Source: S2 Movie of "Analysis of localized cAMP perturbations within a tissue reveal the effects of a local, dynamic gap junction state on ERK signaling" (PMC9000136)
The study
The authors use light to raise cAMP in chosen cells of a cultured epithelial monolayer (MDCK, dog kidney cells), either in all cells or in a few, and follow ERK activity in single cells over time.

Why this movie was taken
It is one of the reference experiments in which every cell is an "emitter", meaning it carries bPAC, an adenylyl cyclase that makes cAMP under blue light. All cells also express ERK-KTR-YFP (grey), a reporter that moves between nucleus and cytoplasm: it sits more in the cytoplasm when ERK is active and more in the nucleus when ERK activity is low. Expression level differs between cells. White numbers label individual tracked nuclei. Widefield imaging, 40x objective with 1.5x zoom; no scale bar. The plot below shows the blue-light input against time in minutes: one pulse at 40-80 min (0.125 of maximum) and a second at 120-160 min (0.25 of maximum), in a recording of about 200 min. No drug is mentioned.

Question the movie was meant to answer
Does the distribution of the ERK reporter in the cells change with the light pulses, how quickly, and does it depend on pulse strength or differ between cells?

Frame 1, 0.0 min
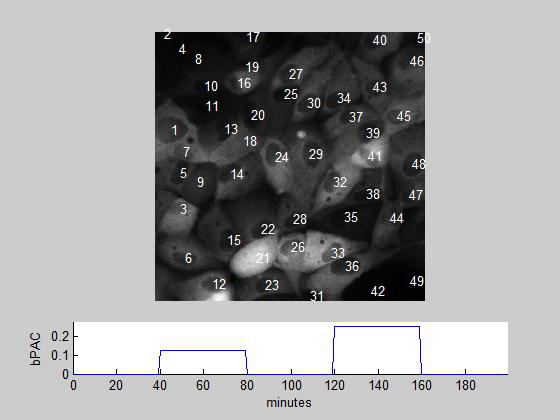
These kidney epithelial cells are in the dark phase, 40 minutes before the first pulse, and most appear to have appreciable ERK activity already. In cells 1, 24, 26, 29, 32 and 33 the nucleus is a dim oval inside brighter cytoplasm, so the ERK-KTR is held mainly outside it. The reporter carries an ERK docking site plus nuclear import and export signals. When ERK phosphorylates it, export wins; when phosphatases undo this, it returns to the nucleus. Basal ERK activity in such monolayers is typically sustained by growth factor signalling through Ras, Raf and MEK.

Every cell also carries bPAC, so blue light should raise cAMP throughout the sheet. In other cells, cAMP acting through PKA or Epac can either restrain Raf-1 or, via Rap1 and B-Raf, stimulate ERK, so the direction of the response here is what the two pulses will test.

The cells already differ. Cell 21 is bright throughout with no clear nuclear dip, which could mean low ERK activity, but its compact shape suggests a rounded or thick cell in which widefield blur hides the nucleus. Cells 35 and 42 are very dim, which reflects low reporter expression; only the nuclear-to-cytoplasmic contrast within each cell reports ERK.

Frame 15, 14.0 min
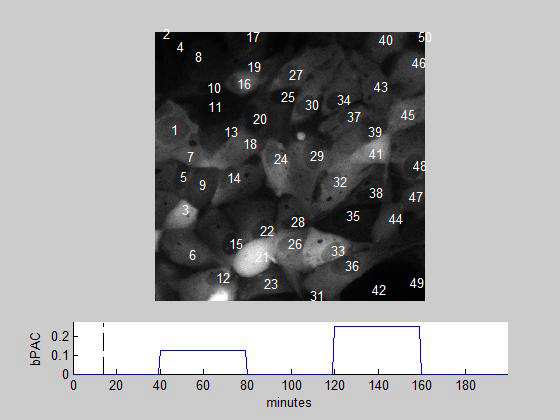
ERK activity falls across much of the sheet while the cells are still in the dark, so the scheduled bPAC pulse cannot be the cause. The ERK-KTR enters nuclei that previously excluded it: in cells 6, 14, 24 and 29 the nuclear dip fades within about 5 minutes and is weakest near 9 min, when the nuclear signal in cell 24 has risen from about 0.6 to 0.9 of its cytoplasm. By 14 min it is already turning back in 6, 24 and 29, so this is a brief dip in ERK activity rather than a lasting loss. Small vacuoles stay dark and sharp in cell 33, so defocus alone is unlikely to explain it.

Phosphatases have probably overtaken MEK for a few minutes, letting the reporter be imported. The trigger could be handling, or light that reached bPAC while the recording was set up; a spontaneous fluctuation is also possible.

The fall is uneven: cell 26 loses contrast later and keeps a faint oval, cells 1 and 33 keep a nuclear outline, and cell 12 still excludes the reporter. Cells 3 and 21 become more compact, so their brightening probably reflects thickness as much as reporter level.

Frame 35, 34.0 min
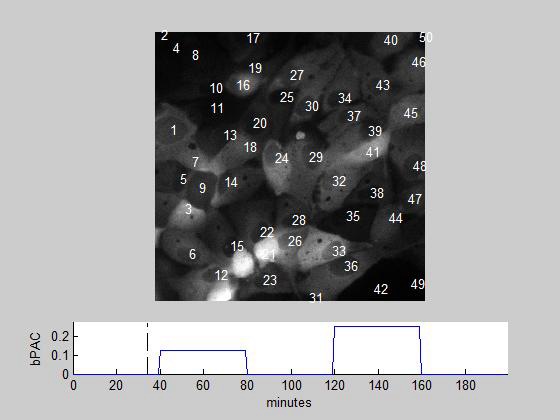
ERK activity recovers in many cells, still before any bPAC pulse. The ERK-KTR keeps leaving the nucleus in cells 1, 6, 14, 24, 29 and 33, whose dim ovals deepen from about 14-18 min and are clear by 26-34; cell 12 still excludes it, while cell 32 shows little return. Because the sheet is still being imaged, steady activation of bPAC by the imaging light is unlikely. A single stimulus around the start of recording fits better: in a companion recording where every cell also carries bPAC, nuclei are reporter-rich in the first minutes and lose that enrichment by about 28-38 min, again in the dark. Setup light acting on bPAC would explain both, but handling or a spontaneous fluctuation is not excluded. The first pulse will therefore arrive just after a transient, and on a baseline that differs between cells.

Cell 21 divides: it stays rounded until 21 min, elongates by 24, is pinched by a furrow at 26-27, and is two compact daughters by 31. It was therefore mitotic, probably with its nuclear envelope broken down, letting the reporter mix throughout. Its uniform brightness said nothing about ERK, and the daughters remain too rounded to read.

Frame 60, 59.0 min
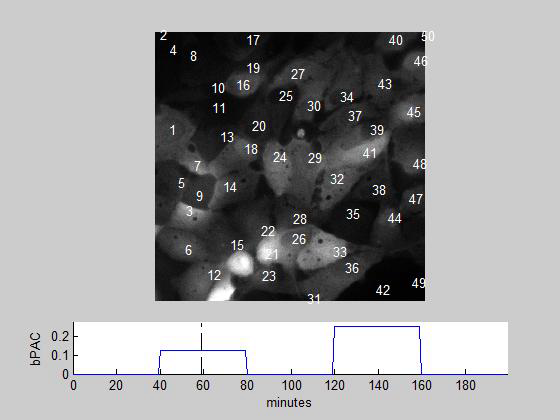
ERK activity falls across much of the sheet after the first blue-light pulse begins, the direction expected if bPAC-made cAMP restrains the pathway. The ERK-KTR still leaves dim nuclei in cells 1, 6, 24, 29, 33 and 36 at 38 min. The dips weaken first in 1, 14 and 24, about 4 minutes into the light, and are mostly lost there by 51. Cells 6 and 12 lag by about 5-8 minutes and lose theirs only by 55-59. In cell 45 the nucleus is already brighter than its cytoplasm at 59. In MDCK cells treated with the cyclase activator forskolin for a day, PKA activity rises while Raf-1 and phosphorylated ERK fall (PMC10772552); here a faster brake of that kind would let phosphatases dephosphorylate the reporter and nuclear import win.

The dark-phase fall was as fast but smaller: cells 12 and 24 now hold more nuclear reporter than they did at its peak. Timing alone still does not prove causation; recovery after 80 min and the stronger pulse are better tests. Cell 26 keeps a dim nuclear oval, so its response is weaker or slower.

The daughters of cell 21 exit mitosis unevenly: the one still labelled 21 dims and spreads, probably re-attaching, while its sister near cell 15 stays compact.

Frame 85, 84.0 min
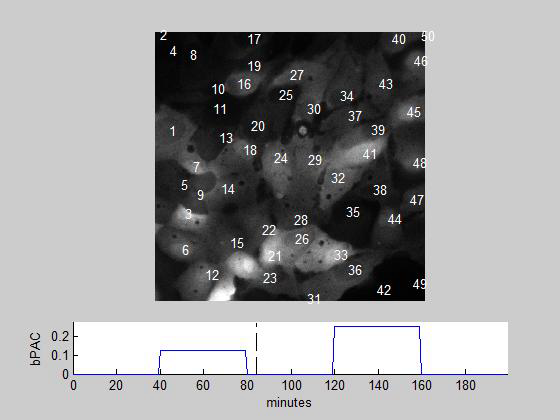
ERK activity keeps falling through the rest of the first pulse, and in some cells the ERK-KTR now concentrates inside the nucleus instead of merely evening out. Nuclei of cells 6, 33, 45 and 48 stand out above their cytoplasm by about 70-79 min, and 12 and 24 also pass the even point: cell 24 reaches about 1.3 times its cytoplasm and cell 12 about 1.2. Cells 29 and 32 stay closer to even. The dark-phase dip peaked within about 9 minutes and then reversed, whereas this one deepens or holds for as long as the light is on. That strengthens the case that bPAC-made cAMP holds the pathway down, though one comparison cannot exclude drift.

At 84 min the light has been off for only about 4 minutes, and the quickest cells are just turning: 24 and 14 lose some nuclear signal and a faint oval returns in 1, while 6 and 12 remain at their peak. bPAC itself is known to switch off fast, but phosphodiesterases must clear cAMP and PKA targets must be dephosphorylated before export resumes.

Cell 26 still keeps a dim nucleus, a persistent difference from neighbouring 33.

The sister cell near 15 dims and broadens, probably re-spreading after mitosis. Near cell 9, the dim area shrinks as brighter cytoplasm advances from its edges, probably neighbours spreading over or against a weakly expressing cell.

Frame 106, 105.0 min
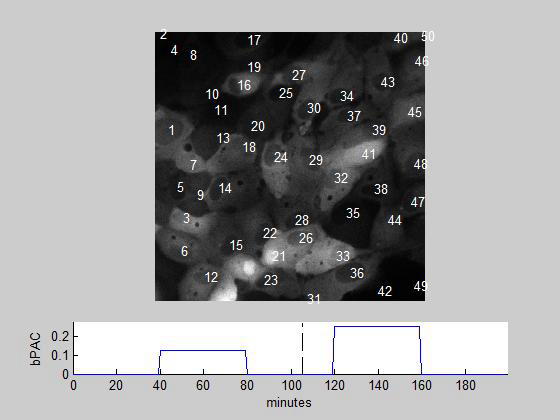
ERK activity recovers in many cells after the first light pulse ends, as expected if bPAC-made cAMP had been restraining it. The ERK-KTR leaves the nucleus again: cells 1, 14 and 24 have lost half their nuclear gain within about 5-8 minutes of light-off and show dim ovals by 90-94, as do 16, 30 and 36. Cells 6 and 12, which were also slow to respond, are half recovered only 15-18 minutes after light-off and show dips by 98-105. In other cells with bPAC, cAMP has dropped significantly 12 minutes after illumination (PMC5571193), so these lags probably combine cAMP breakdown, reversal of PKA phosphorylation, renewed MEK signalling and reporter export. Suppression and recovery now both follow the light, although the dark-phase transient means a second cycle is still needed.

Recovery is uneven. Cell 26's persistent dip sharpens, while 33 loses its bright nucleus but is only slightly below even by 105, and 32 changes little.

The sister cell near 15 develops a compact bright centre within dimmer cytoplasm, probably reporter gathered in its re-formed nucleus and consistent with low ERK activity after division, though thickness could contribute. Cell 3 flattens and dims.

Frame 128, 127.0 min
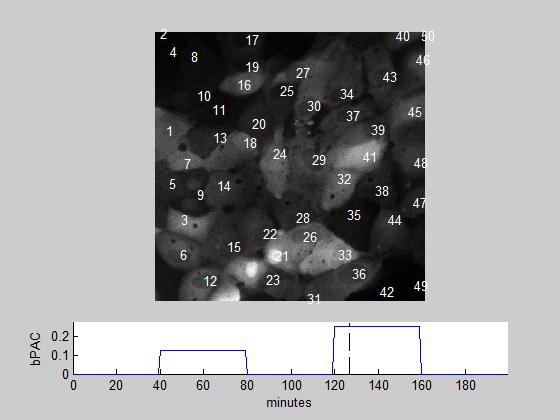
ERK activity first completes its recovery and then falls again within minutes of the second, stronger blue-light pulse, reproducing the first response. By 110-119 min the ERK-KTR leaves clear dim nuclei in cells 1, 6, 12, 14, 24, 26, 29, 30 and 36, and cell 33 also regains its dim nuclear oval at about 112-119, so it recovered late rather than failing to recover. At 127, 7 minutes into the light, the dips are nearly lost in 1, 14, 24 and 36. In 14 and 24 the change starts about 4-5 minutes after light-on, as in the weaker pulse. Suppression, recovery and renewed suppression now follow the light, so a bPAC-cAMP brake on ERK is a better explanation than spontaneous drift.

Cell 26, which kept its dip through the weaker pulse, now holds only a faint one. That suggests a graded response, with stronger cAMP input overcoming a less sensitive cell, although pulse order is a confound. Cells 6 and 12 still exclude some reporter, as they did at this stage of the first pulse, so they are probably slow rather than resistant.

The daughter labelled 21 develops a compact bright centre, as its sister did. This is probably reporter collecting in its re-formed nucleus; because it appears before the light, it likely reflects post-mitotic state, or thickness, rather than cAMP.

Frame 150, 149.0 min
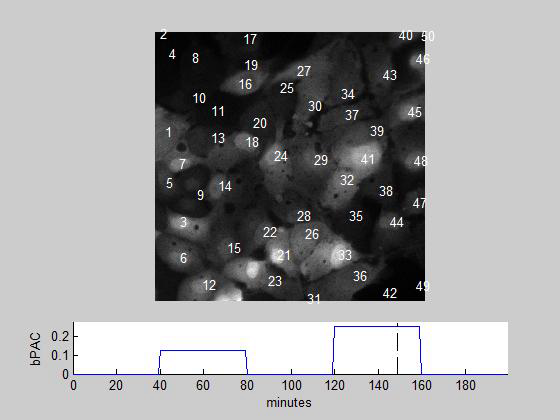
ERK activity falls further as the stronger pulse continues, and the ERK-KTR now concentrates inside many nuclei. In cells 7, 14, 18, 24 and 33, nuclei stand out above their cytoplasm by about 138 min; 3, 41, 45 and 48 also gain brighter centres. Cell outlines stay broadly similar, so thickening alone is unlikely to explain this. Cells 6 and 12, slow in both pulses, lose their dips by about 132 and have nuclei brighter than their cytoplasm by 143-149.

Cells 14 and 24 level off by about 138, whereas 6 and 12 are still climbing at 149, so cAMP-PKA inhibition probably persists while phosphatases and nuclear import shift the remaining pool at a pace set by each cell.

The weaker pulse had also produced bright nuclei in some cells, so the difference is of degree. Cell 24 now reaches a nuclear level about 1.8 times its cytoplasm against about 1.3 before, and bright nuclei are more widespread, but 6, 12 and 14 end only slightly above their earlier peaks. The half-change comes at about 9-16 minutes in these cells for both pulses, so stronger light deepens suppression more than it speeds it. Prior exposure remains a confound.

Cell 26 loses its dip but gains no bright nucleus, and 1, 32 and 36 stay nearly even, so sensitivity varies.

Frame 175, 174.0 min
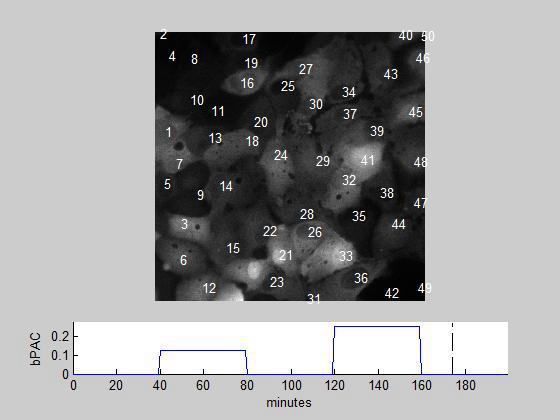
ERK activity stays suppressed while bPAC is lit and begins to recover within about 4-9 minutes of the stronger pulse ending, as the ERK-KTR drains out of nuclei. Nuclei 7, 14, 18, 24 and 33 stay brighter than their cytoplasm through 157-162 min, and 6 and 12 brighten to their peak by about 159. Contrast weakens from about 164-166 in 7, 14, 18 and 24. By 174 it is gone in 7, 18 and 24 and has reversed to a dim oval in 14. Cells 16, 30 and 36 also show dim ovals by 174. Cell 26 regains its dip by about 170-174, among the earliest. Nuclei 6 and 12 have only reached even by then, and 33 is fading but still brighter than its cytoplasm.

The start of recovery resembles that after the weaker pulse, with the same quick and slow cells. Stronger light therefore deepens suppression without clearly delaying its reversal, probably because phosphodiesterases clear the extra cAMP quickly and MEK then re-phosphorylates ERK. A second reversal makes reversible cAMP inhibition more convincing than drift.

Cell 41 and the sister cell near 15 keep bright centres. The latter's persistence through light-off supports a post-mitotic or thickness effect.

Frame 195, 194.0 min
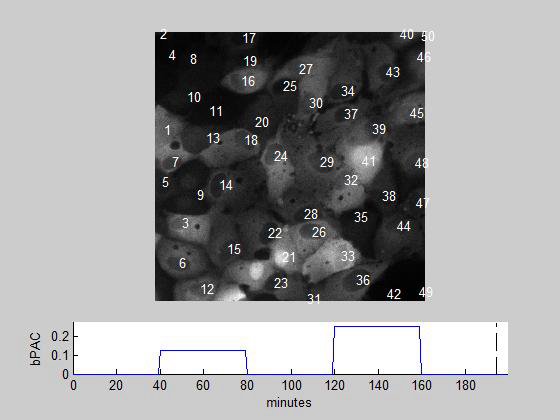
ERK activity now recovers past the midpoint in many cells, so the ERK-KTR goes from enriched in the nucleus to excluded from it. The dips already present in 26 and 14 deepen, nucleus 7 is a dim oval by 177-181, and 24 follows by about 181. The slow cells 6 and 12 regain theirs by 184-187, and 29 and 37 are clear by 187-194. Cells 6, 7, 12, 14 and 24 had bright nuclei during the light, so the same cells have crossed the full range and their reporter remains responsive.

Cell 24 regains a clear dip about 20 minutes after light-off and 14 sooner. The slow cells are half recovered about 15 minutes after light-off, much as after the weaker pulse. The deeper suppression therefore costs little recovery time, consistent with prompt cAMP clearance and reversal of PKA phosphorylation, followed by MEK reactivation; none of these steps is seen directly.

Cells 3, 32 and 33 lag: their bright or even nuclei fade to faint ovals by about 187-194. Cell 33 had regained a clear dip before this pulse, so it is probably recovering late again rather than losing ERK drive for good. The sister cell near 15 keeps its bright nucleus, so its state remains largely independent of the light.

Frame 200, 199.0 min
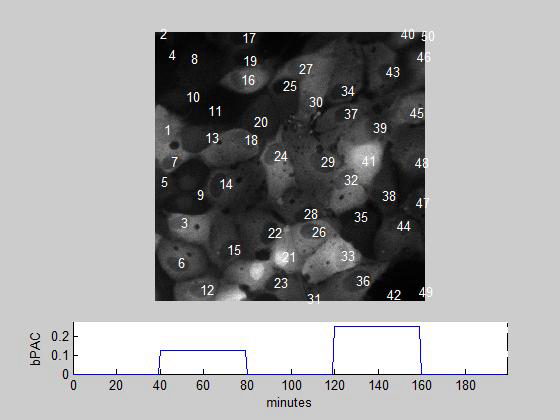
ERK activity holds at its recovered level over these last five minutes, with little visible change. The ERK-KTR stays excluded from nuclei 6, 7, 12, 14, 16, 24, 26, 29, 36 and 37 nearly 40 minutes after light-off, so export now roughly balances import, probably because MEK signalling has returned as cAMP fell. No new dark-phase drop like the one near 9 min appears, though this window is too short to rule one out.

Cells 3, 32 and 33 show only faint nuclear ovals and the sister near 15 keeps its bright nucleus, so cell differences outlast the light.

Across the movie, ERK starts to fall about 4-9 minutes into each pulse and starts to recover about 4-9 minutes after it. Suppression is deeper and more widespread with the stronger pulse, though pulse order still confounds dose. Because every cell carries bPAC, this movie alone cannot separate cAMP from a direct effect of blue light. In a companion recording at full light, some bPAC-free cells keep dim nuclei through the second pulse while a bPAC-carrying cell fills its nucleus, which argues against light alone.

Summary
In this kidney epithelial sheet, ERK activity sets where the ERK-KTR sits: phosphorylation drives it out of the nucleus, and dephosphorylation lets it return. bPAC makes cAMP under blue light, and cAMP probably restrains ERK upstream; in MDCK cells, forskolin treatment raises PKA activity and lowers Raf-1 and phosphorylated ERK (PMC10772552). At the start most readable cells excluded the reporter from their nuclei. In the dark, activity dipped to a low near 9 min and recovered by 26-34 min. After the weaker pulse began at 40 min, nuclear dips faded from about 44 min in the quickest cells and by 55-59 in slow ones, and by 70-84 some nuclei were brighter than their cytoplasm. Exclusion returned from 90-94 (quick cells) to 98-119 (slow cells). The stronger pulse at 120 min weakened the dips from 124-129, and by 138-159 bright nuclei were more widespread. Recovery began around 164-169 min, and clear exclusion returned at 170-194 and held to 199. Meanwhile cell 21 divided (24-31 min). The fall and reversal with both pulses fit a reversible cAMP brake on ERK.

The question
Yes, the ERK-KTR moves with the light. It starts to enter nuclei about 4-9 minutes into either pulse, reaches half its change at roughly 9-18 minutes, and after light-off is half reversed in about 4-11 minutes in quick cells and 15-18 in slow ones (compare 38 with 79, 119 with 149, and 159 with 194 min). The stronger pulse appears to suppress ERK more: the nuclear level in cell 24 reaches about 1.8 times its cytoplasm against about 1.3, and bright nuclei are more widespread. In cells 6, 12 and 14 the gain is small, the speed barely changes, and pulse order confounds dose. Cells clearly differ: 26 kept a dim nucleus through the weaker pulse, while 6 and 12 were slow on and off in both. The dark-phase dip weakens attribution of the first onset alone. A direct light effect cannot be excluded here, but in a companion recording some bPAC-free cells kept nuclear exclusion through the second full-strength pulse.

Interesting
First, ERK activity dipped and recovered across many cells before any pulse (0-34 min). Another recording with bPAC in every cell also starts with reporter-rich nuclei that fade by about 28-38 min, so a stimulus at the start, such as setup light acting on bPAC or handling, is more likely than chance fluctuation. MDCK cells can also activate PKA in neighbours through bursts of prostaglandin E2 (PMC10945702). I am sure of the change, not its cause; long dark recordings of bPAC-free cells, with and without deliberate setup light, would separate these.

Second, both daughters of cell 21 developed compact bright centres, and the sister near cell 15 kept hers through light-on and light-off to 199 min. This could mean low ERK activity after mitosis, or only a thick cell centre. My confidence is low; confocal imaging with a nuclear marker and a non-phosphorylatable KTR across many divisions would test it.

Third, cells seem to keep their own response style across pulses: 14 and 24 are quick, 6 and 12 slow in both directions. Neighbour 26 resisted the weaker pulse and recovered early, while 33 gained a bright nucleus in both pulses and regained its dip late (clear by 112-119, only faint at the end). They may differ in bPAC level, phosphodiesterase activity or growth factor drive. The differences are clear but rest on a few cells; imaging a cAMP sensor and tagged bPAC alongside the KTR, with pulse order reversed, would test this.

